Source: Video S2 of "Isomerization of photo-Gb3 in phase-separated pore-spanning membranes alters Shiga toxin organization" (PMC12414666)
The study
The authors build artificial lipid bilayers over porous silicon nitride micro-cups (3 µm pores) containing photo-Gb3, a light-switchable azobenzene version of the Shiga toxin receptor glycolipid, and use light to change its shape. UV-A (365 nm) is used for trans-to-cis switching, blue light (435–460 nm) for cis-to-trans.

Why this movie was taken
It follows membranes without bound toxin through UV and then blue irradiation (15 s each in the methods). There are no cells. Lipids: DOPC/SM18:0/cholesterol/photo-Gb3/ATTO655-DOPE (37:20:22:20:1). Left, red: ATTO655-DOPE, a marker of the liquid-disordered phase, largely excluded from the liquid-ordered phase. Middle, blue: calcein, a water-soluble dye trapped in the cups, reporting pore coverage and sealing. Right: merge. Round pores carry freestanding membrane; the surroundings are supported membrane. Confocal; printed clock 0.00 to 22.10 min, about 3 s per frame by calculation. Irradiation times are not printed in the two frames seen. Scale bar 4 µm.

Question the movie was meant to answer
Does light switching of photo-Gb3 affect the lipid phase organization or integrity of the freestanding and supported membranes, and if so, where and when?

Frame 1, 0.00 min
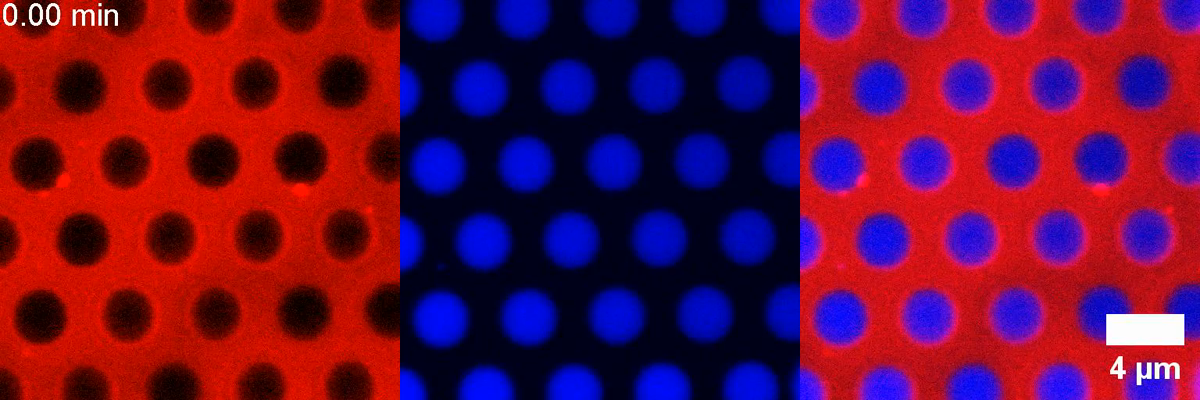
This is a cell-free model of a plasma membrane's outer leaflet chemistry: one continuous bilayer spread over calcein-filled micro-cups, freestanding across each pore and supported on the rims between. Sphingomyelin and cholesterol pack into a liquid-ordered (Lo) phase, while unsaturated DOPC forms the liquid-disordered (Ld) phase that holds ATTO655-DOPE. Photo-Gb3, a fifth of the lipid, carries an azobenzene that is straight in trans and bent in cis. UV should therefore loosen its packing with Lo lipids and blue light restore it; with no toxin bound to cluster the receptor, any remixing would come from the lipids themselves.

At the start, the two regions differ sharply. ATTO655-DOPE fills the supported membrane almost evenly but is depleted over every pore. The pores fall into two groups, half showing about an eighth and half about a quarter of the supported signal, with little between. A missing bilayer would also look dark, yet every cup in view retains calcein, so the pores are most likely sealed by Lo-rich membrane. Theory likewise predicts that the free and the adhering parts of a pore-spanning membrane can settle at different compositions (PMC3565373). Focus or substrate optics could exaggerate the contrast. The supported membrane shows no resolvable domains, though smaller ones could be hidden. Photo-Gb3 is presumably mostly trans, but it is unlabelled here.

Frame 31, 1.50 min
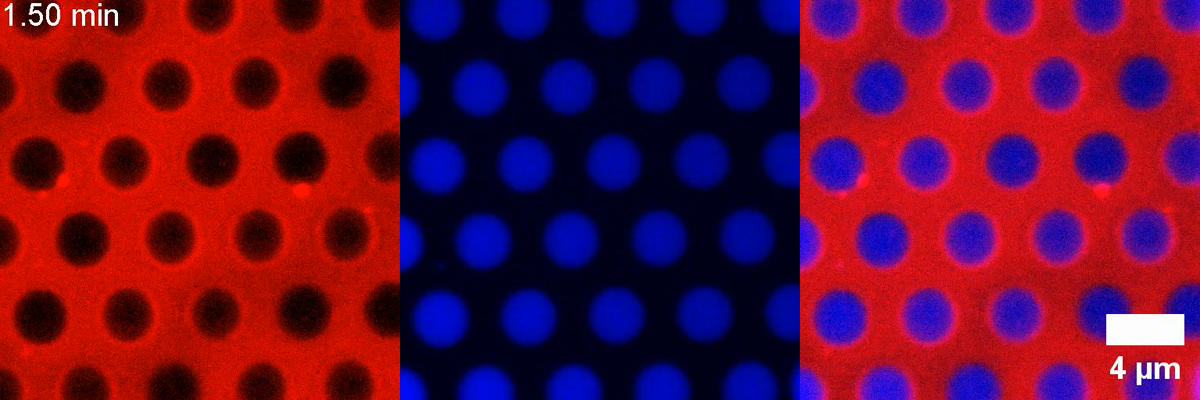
The membrane keeps its overall phase pattern through this first minute and a half. ATTO655-DOPE stays spread over the supported bilayer and depleted over the same pores, with the same pores most depleted. Lipids in fluid bilayers diffuse micrometres within seconds, so this constancy suggests that the Lo-rich pore membrane and the Ld-rich supported membrane are near a steady partition. It serves as a baseline, probably recorded before UV.

The baseline is not perfectly quiet. Faint ATTO655-rich specks appear for a frame or two in some of the most depleted pores, and these pores become slightly more mottled than at 0.00 min. They could be small, short-lived Ld fluctuations in a membrane close to mixing. The calcein-excitation light may contribute, since blue light leaves some photolipid in cis (about a fifth for a related lipid, PMC9536078), but this is a guess.

Calcein dims by about a fifth, smoothly and in all cups, with none emptying suddenly. A ruptured membrane would release dye from its own 3 µm cup almost at once, so gradual bleaching of trapped dye by repeated scanning is the likelier cause, though a slow leak common to all cups is not excluded. The bilayers over the pores therefore appear intact.

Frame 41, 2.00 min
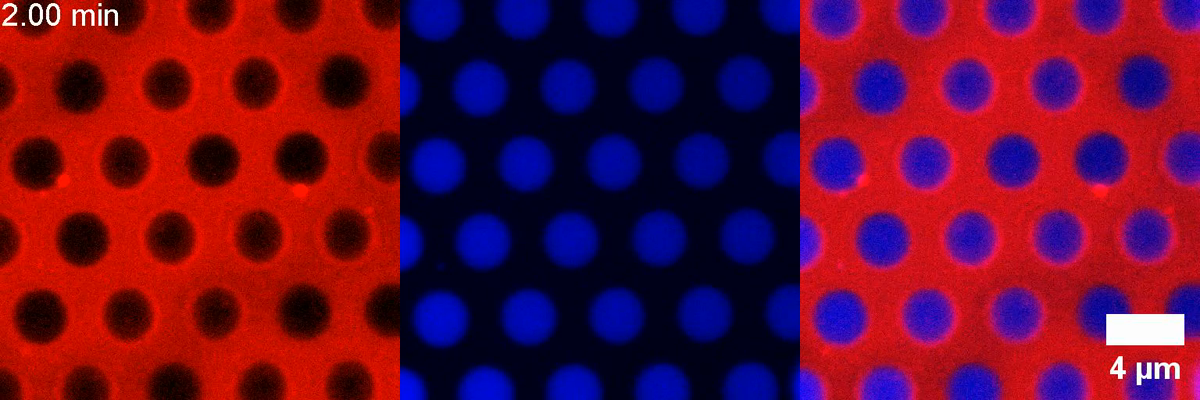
The membrane stays in the same partition for another half minute: the pores remain Lo-rich and the supported bilayer remains rich in ATTO655-DOPE. Fluctuations continue inside the most depleted pores. In one of them an ATTO655-rich spot about half a micrometre across is visible in several successive frames between about 1.60 and 1.85 min, moving from frame to frame, and has faded by 2.00 min. It is probably a small Ld domain diffusing in Lo membrane, so the pore lipids seem close to nucleating Ld phase even before UV. Every cup still holds calcein, with slight further dimming and no single cup dropping out, so no pore membrane has ruptured.

The differences between pores also persist. Those retaining more ATTO655-DOPE have a faint brighter ring at the edge, while the most depleted pores lack one. The ring could be Ld lipid held where the bilayer bends from the rim onto the pore, or extra membrane seen along a sloping edge; these frames cannot separate the two. Its stability suggests that each pore keeps its own local lipid balance or membrane geometry. Nothing here marks a pulse, so this interval extends the apparent baseline.

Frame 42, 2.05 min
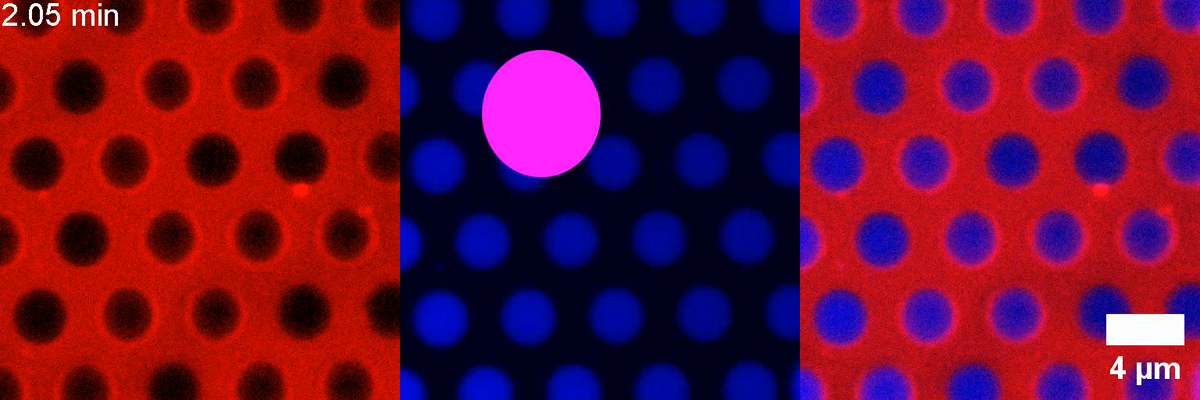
Photo-Gb3 has probably just received its first UV. A uniform, sharp-edged disc appears over the calcein panel but is absent from the merge, where the cups beneath it still hold calcein, so it is an added marker and not dye escaping. It carries no wavelength label, but UV is the expected first step. In this single step calcein falls by about 4% and ATTO655-DOPE in the supported bilayer by about 5%, far more than in preceding frames. A bright ATTO655-rich speck that had sat at one pore's edge since the start is also suddenly gone. These jumps suggest that the 15 s dose was delivered before this frame, in a pause the clock does not count. The speck was probably an attached vesicle or lipid aggregate that detached or merged with the bilayer; why it went now is unknown.

The pore membranes have not visibly responded yet. ATTO655-DOPE remains depleted over the same pores, and the pores stay sealed. An azobenzene isomerises within picoseconds of absorbing light, but remixing must wait for lipids to diffuse and domains to nucleate, so it is too early to call the phases insensitive.

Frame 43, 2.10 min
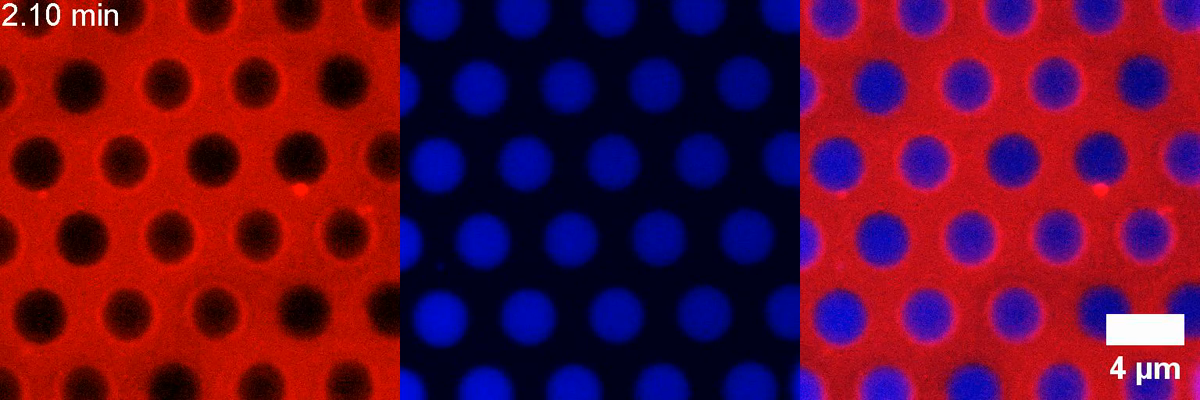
The pore membranes still show no clear response to the probable UV pulse: ATTO655-DOPE remains depleted over the same pores and spread through the supported bilayer, with no Lo domain appearing on the rims and no discrete Ld domain in a pore. The pores also remain sealed, since the cups that lay under the marker hold calcein at a level similar to their neighbours, which argues against any immediate rupture.

The marker lasts only one frame, about 3 s, whereas the methods give 15 s of irradiation. Calcein and ATTO655-DOPE fell together as the marker appeared but do not fall further now, so the exposure is probably over, having been given in an acquisition pause just before the marked frame. How much photo-Gb3 is now cis is unknown, but in related photolipids UV-A leaves only a few per cent in trans (PMC9536078). If much of it has switched, the lipids have not yet visibly remixed, and a slower response through diffusion and domain nucleation remains possible.

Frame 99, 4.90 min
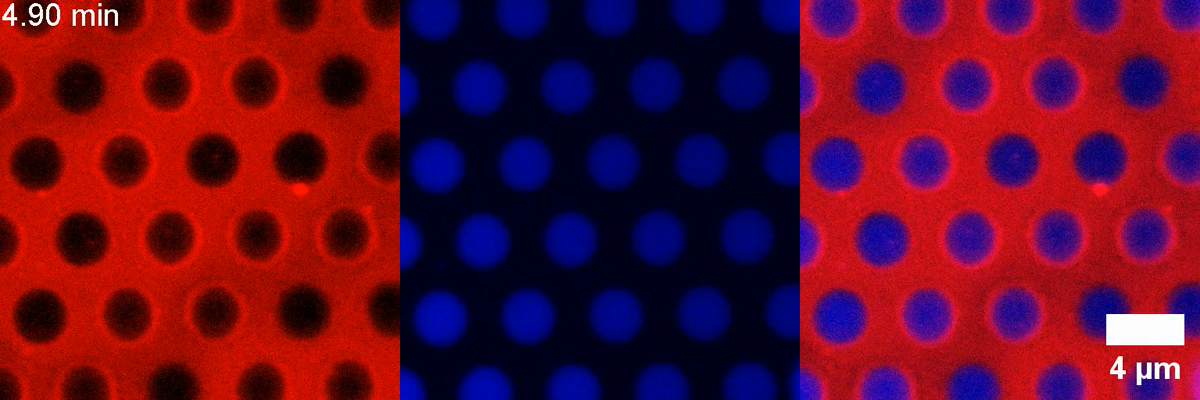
The freestanding membranes now respond, which supports reading the marker as the first UV pulse. From about 2.25 min, some 10 s after the marker, diffuse ATTO655-rich patches mottle the pores, and by 2.40-2.50 min they sharpen into discrete spots about half a micrometre wide. Eleven of the 16 whole pores in view respond, most strongly between 2.5 and 3.2 min. These are most likely Ld domains nucleating within Lo membrane as bent cis photo-Gb3 packs poorly with sphingomyelin and cholesterol. In supported bilayers, cis azobenzene-ceramides likewise open small Ld lakes inside Lo domains (PMC6386522).

The domains then coarsen. In one strongly depleted pore two spots become one brighter spot by about 2.80 min, which wanders and by 3.6 min sits open to the Ld-rich edge. This fits coalescence driven by line tension, with drainage into the rim, although some domains may simply redissolve. By 4.90 min most spots have gone; faint ones remain in a few pores.

The supported bilayer shows no matching domains, perhaps because it is already Ld-rich and held by substrate friction. The companion movie apparently lacking photo-Gb3 shows no such spots after the same marker, which argues against heating or light alone. Calcein dims gradually but stays in every cup, so the pore membranes reorganize without rupturing.

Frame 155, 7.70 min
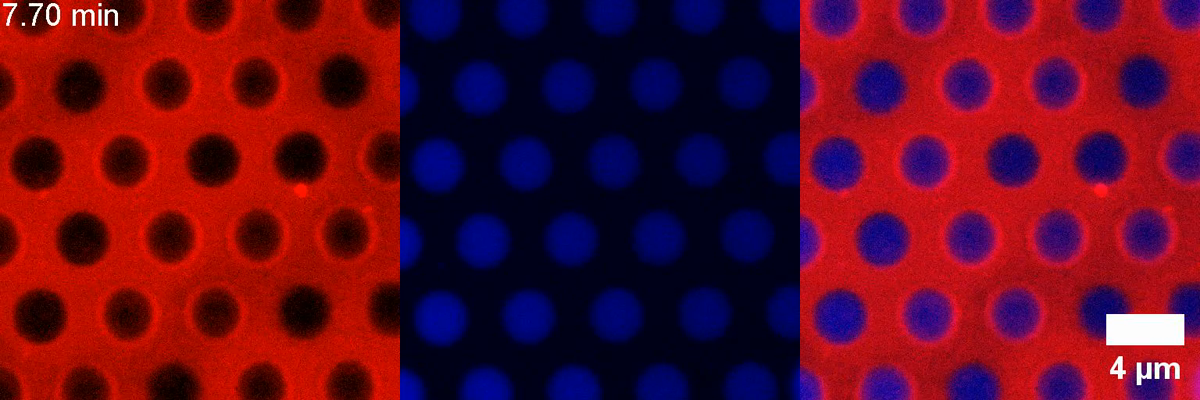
The pore membranes settle unevenly after the probable UV pulse. The discrete bright domains are gone, and three of the strongly depleted pores on one side of the field become smooth. In others on the opposite side, faint ATTO655-rich patches well under a micrometre wide keep appearing and rearranging from frame to frame, more strongly than before UV in one pore and increasingly in two more by 7.70 min. The burst of large domains is thus transient, but part of the freestanding membrane stays in a fluctuating state in which small Ld patches form and dissolve. The overall partition is otherwise like the baseline: Lo-rich pores, an Ld-rich supported bilayer, and the same pores most depleted.

Persistent fluctuations fit photo-Gb3 that is still largely cis and keeps the Lo membrane close to mixing. Cis photolipids can stay fairly stable in dark bilayers (PMC9221121), although calcein-excitation light may return some to trans here. Why neighbouring pores differ is unclear; local composition or a slight focus tilt could contribute.

Calcein dims further and smoothly in all cups, with none emptying, so the pore membranes remain sealed, and bleaching remains the simplest cause.

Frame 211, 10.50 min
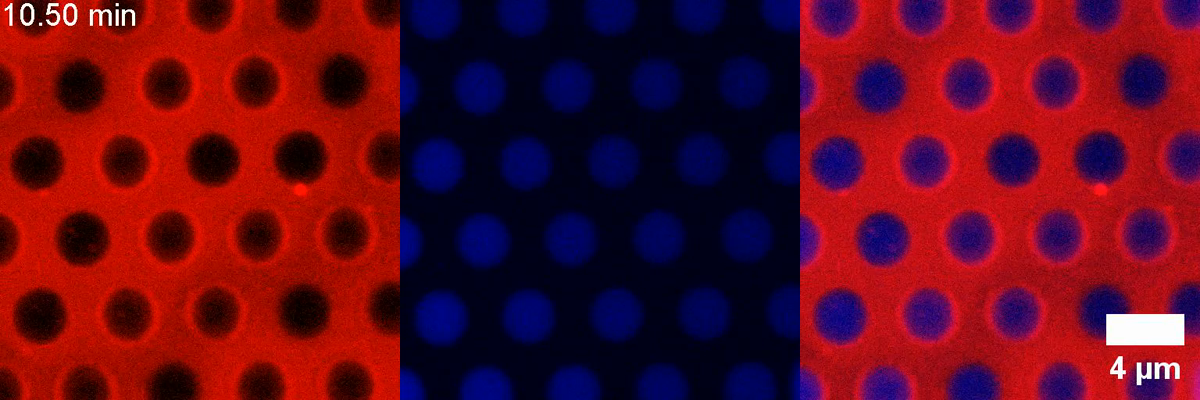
The freestanding membranes remain split into calm and fluctuating pores. In four strongly depleted pores on one side of the field, and in a less depleted neighbour, small ATTO655-rich patches keep forming and rearranging; at 10.50 min one pore holds two of them clearly. The strongly depleted pores on the opposite side stay smooth. No large domains return, and the supported bilayer shows none.

The patches change within a frame or two yet recur for minutes, so they look like a sustained compositional fluctuation and not like leftovers draining away. More than eight minutes after the probable UV pulse, these pores are probably held close to mixing by photo-Gb3 that remains partly cis. That is inferred, since the isomer is not seen, and weak patches in the less depleted pores would be hard to detect. Nothing here marks a blue pulse.

Calcein fades a little further in all cups together and none empties, so the pore membranes have kept their seal well beyond the burst of domains.

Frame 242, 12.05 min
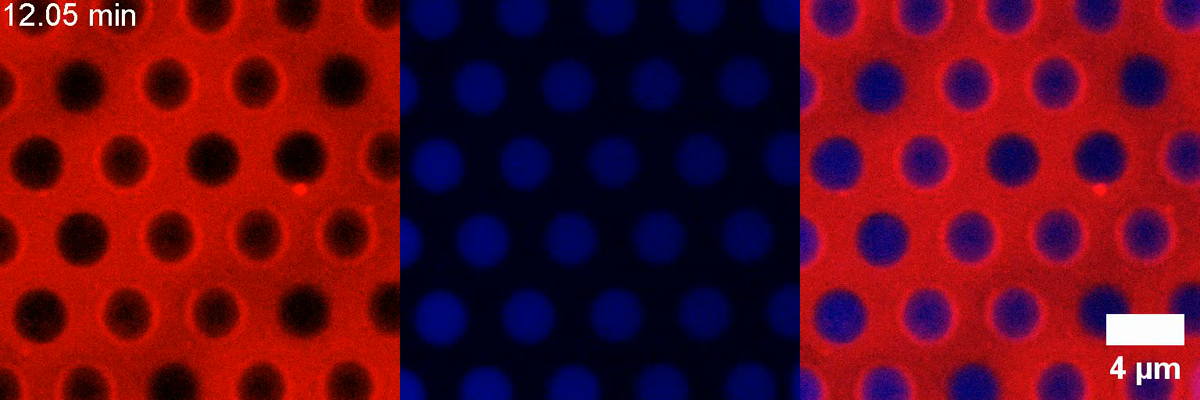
The freestanding membranes still fluctuate in places just before the second pulse. One of the fluctuating strongly depleted pores calms by about 11.5 min, and another weakens, but a third becomes as mottled as at any time since the domain burst, with ATTO655-rich patches shifting up to 12.05 min. The strongly depleted pores on the other side of the field stay smooth, and the supported bilayer shows no domains.

Ten minutes after the probable UV pulse, part of the membrane has therefore not returned to a uniform Lo-rich state. The likeliest reason is that enough photo-Gb3 remains cis to keep small Ld patches forming, while slow relaxation or partial switching by the calcein-excitation light may be calming some pores. This gives a useful reference for any later pulse, because both a loss and a gain of domains would be visible. Every cup keeps its calcein, with little further dimming, so the pores remain sealed.

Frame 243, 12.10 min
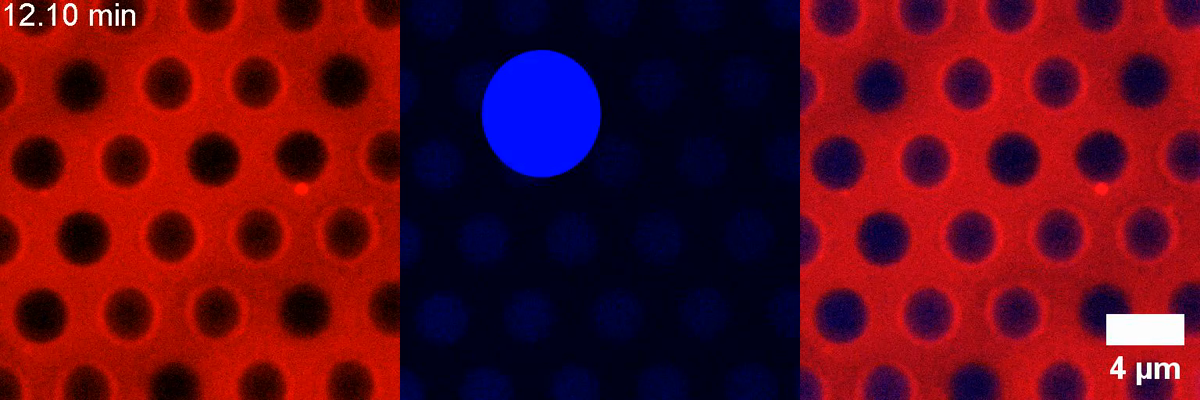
The membrane has probably just received its blue pulse, which should return cis photo-Gb3 to trans, and the freestanding membranes respond at once. In the two strongly depleted pores still fluctuating most at 12.05 min, the ATTO655-rich patches vanish in this single step and the remaining ATTO655 signal drops by about a quarter to a third. Straight trans photo-Gb3 should favour Lo packing, so small Ld patches would dissolve or be expelled. Already smooth, strongly depleted pores hardly change, which argues against a focus shift or spill-over from calcein. One other strongly depleted pore, beside an attached ATTO655-rich speck, does the opposite: it suddenly brightens by about two thirds, mainly on the side facing the speck. Ld lipid may have entered it, or its membrane may have moved.

A second added disc marks the event, and calcein drops by just over half in every visible cup within one frame. Blue light at 435-460 nm excites calcein strongly and would bleach it; at the first marker the step was only about 4%. The companion movie apparently without photo-Gb3 shows a similar shared drop, so the light, not the photolipid, is the likely cause. Because these changes are already complete, the 15 s dose was probably delivered in a pause before this frame.

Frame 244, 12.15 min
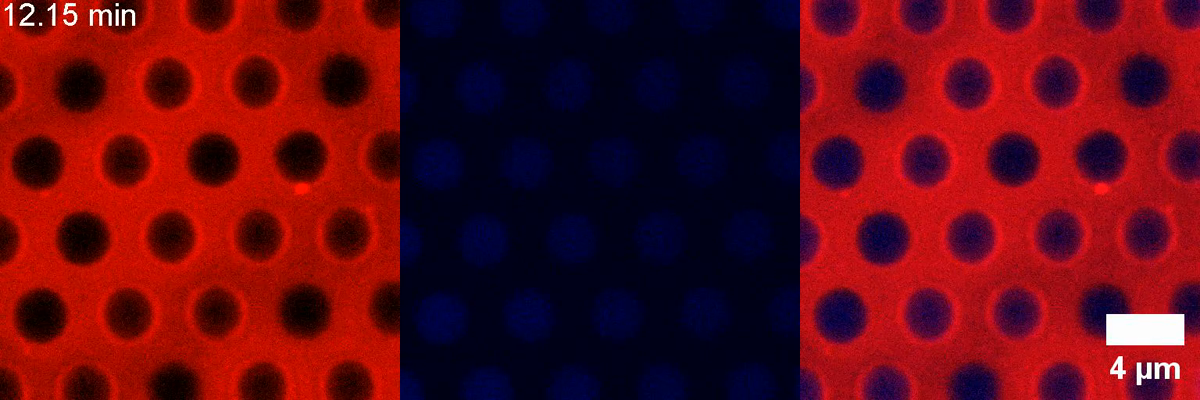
The pore membranes hold the changes made by the probable blue pulse. About three seconds on, the pores that had been mottled with small Ld patches remain smooth and darker in ATTO655-DOPE, and the one pore that brightened stays brighter, still unevenly across its width. That these states persist after the marker has gone means that they are real membrane changes and not traces of the overlay. The supported bilayer is unchanged, and no new Ld domain nucleates in a pore. Restored trans photo-Gb3 is the likely reason for the smoothing, while the brightened pore suggests that rearrangement can also shift lipid or membrane shape locally.

Calcein remains dim but confined to every cup, including those the marker had covered, and does not fall further. Cups far from the marker are at essentially the same level as in the previous frame, so the loss was real and complete by then. That fits bleaching that stopped with the light and argues against continuing leakage, though a brief loss during the pulse is not excluded.

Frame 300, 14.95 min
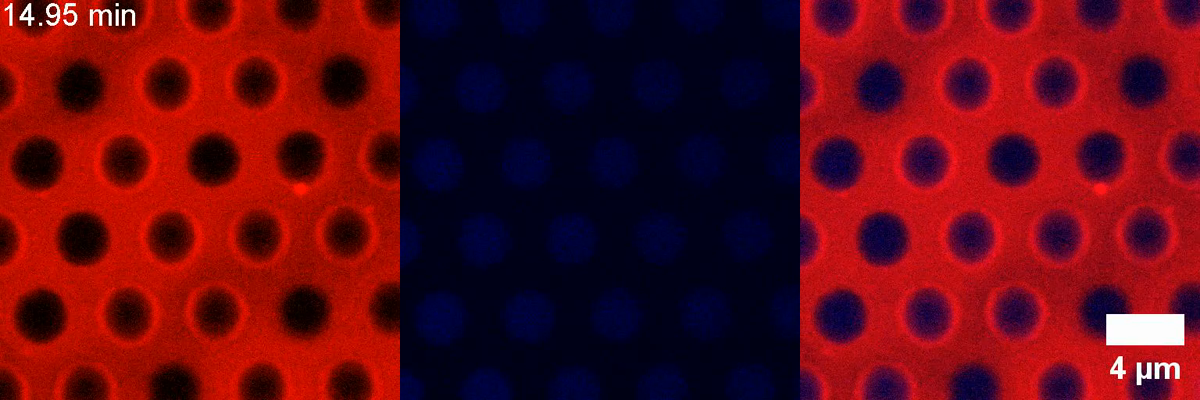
The pore membranes stay in the smoother state reached at the probable blue pulse. Nearly three minutes on, pores that fluctuated after UV remain even and strongly depleted of ATTO655-DOPE, and no Ld patch returns. The two pulses thus act in opposite directions: UV is followed by Ld domains and fluctuations in the freestanding membrane, blue light by their loss. That matches photolipids whose cis form opens Ld lakes in Lo membrane and whose trans form closes them (PMC6386522), though isomer state is not seen here.

The pore that brightened at 12.10 min does not recover. Its ATTO655-DOPE is uneven for about 20 s, then settles near its new level, and a faint ring develops at its edge, so it is moving toward the less depleted class of pores. As a single pore, it cannot be assigned to photo-Gb3. Rings around the less depleted pores also become gradually more distinct.

Calcein rises by a few per cent within about 20 s, perhaps as dye recovers from a dark state, and then fades slowly. It stays confined to every cup, which supports bleaching during the pulse over a persistent leak.

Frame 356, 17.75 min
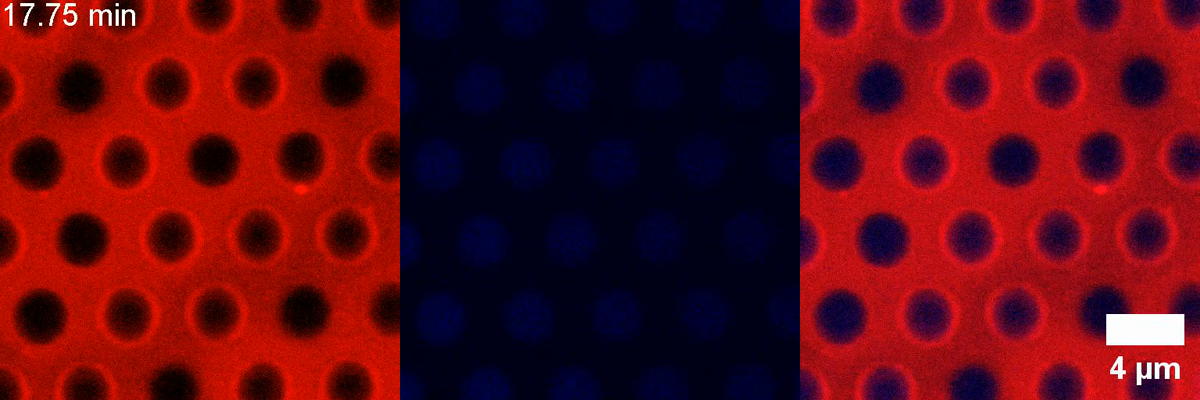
The membrane remains in the state set at the probable blue pulse, more than five and a half minutes earlier. The strongly depleted pores are smooth, with no return of the small Ld patches that flickered in several of them for ten minutes after UV, and no domain appears on the rims. The less depleted pores darken slightly further, but the supported bilayer does too, so dye bleaching or slow focus drift could account for much of it.

The pore that brightened at 12.10 min keeps its higher ATTO655-DOPE and gains a little more, although it is still darker than the less depleted pores. A change held this long is not a flicker. Its membrane has probably moved to a new lipid balance or shape.

The lasting calm fits photo-Gb3 that is now mostly trans and compatible with Lo packing. Calcein is faint yet still confined to every cup, with only slight further fading shared by all, as expected for bleaching. Pores of both classes retain it alike, so their different lipid balance does not reflect broken seals.

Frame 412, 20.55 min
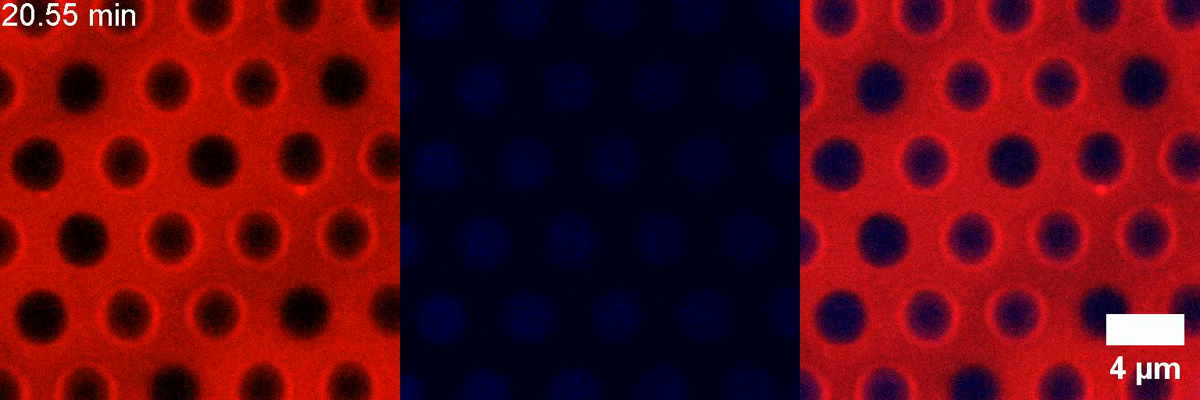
The membrane does not visibly change over these nearly three minutes. The pores remain Lo-rich and smooth, the supported bilayer stays rich in ATTO655-DOPE, and no domain forms in either. More than eight minutes after the probable blue pulse, this is a stable partition. It differs from the ten minutes after UV, when several pores kept forming small Ld patches, so blue light appears to have ended the UV-induced fluctuations. Which isomer of photo-Gb3 now dominates is still inferred, not seen.

The pore that brightened at the blue pulse remains brighter, with a ring at its edge. The ATTO655-bright speck fixed beside it has been there from the beginning. Ld domains moved and vanished within minutes, so this is more likely an attached vesicle or lipid aggregate; it might have disturbed that pore, but nothing shows lipid passing between them.

Calcein is now very faint, but every cup remains distinguishable and none drops out alone. The pores are probably still sealed, though so little signal makes a slow shared leak harder to exclude.

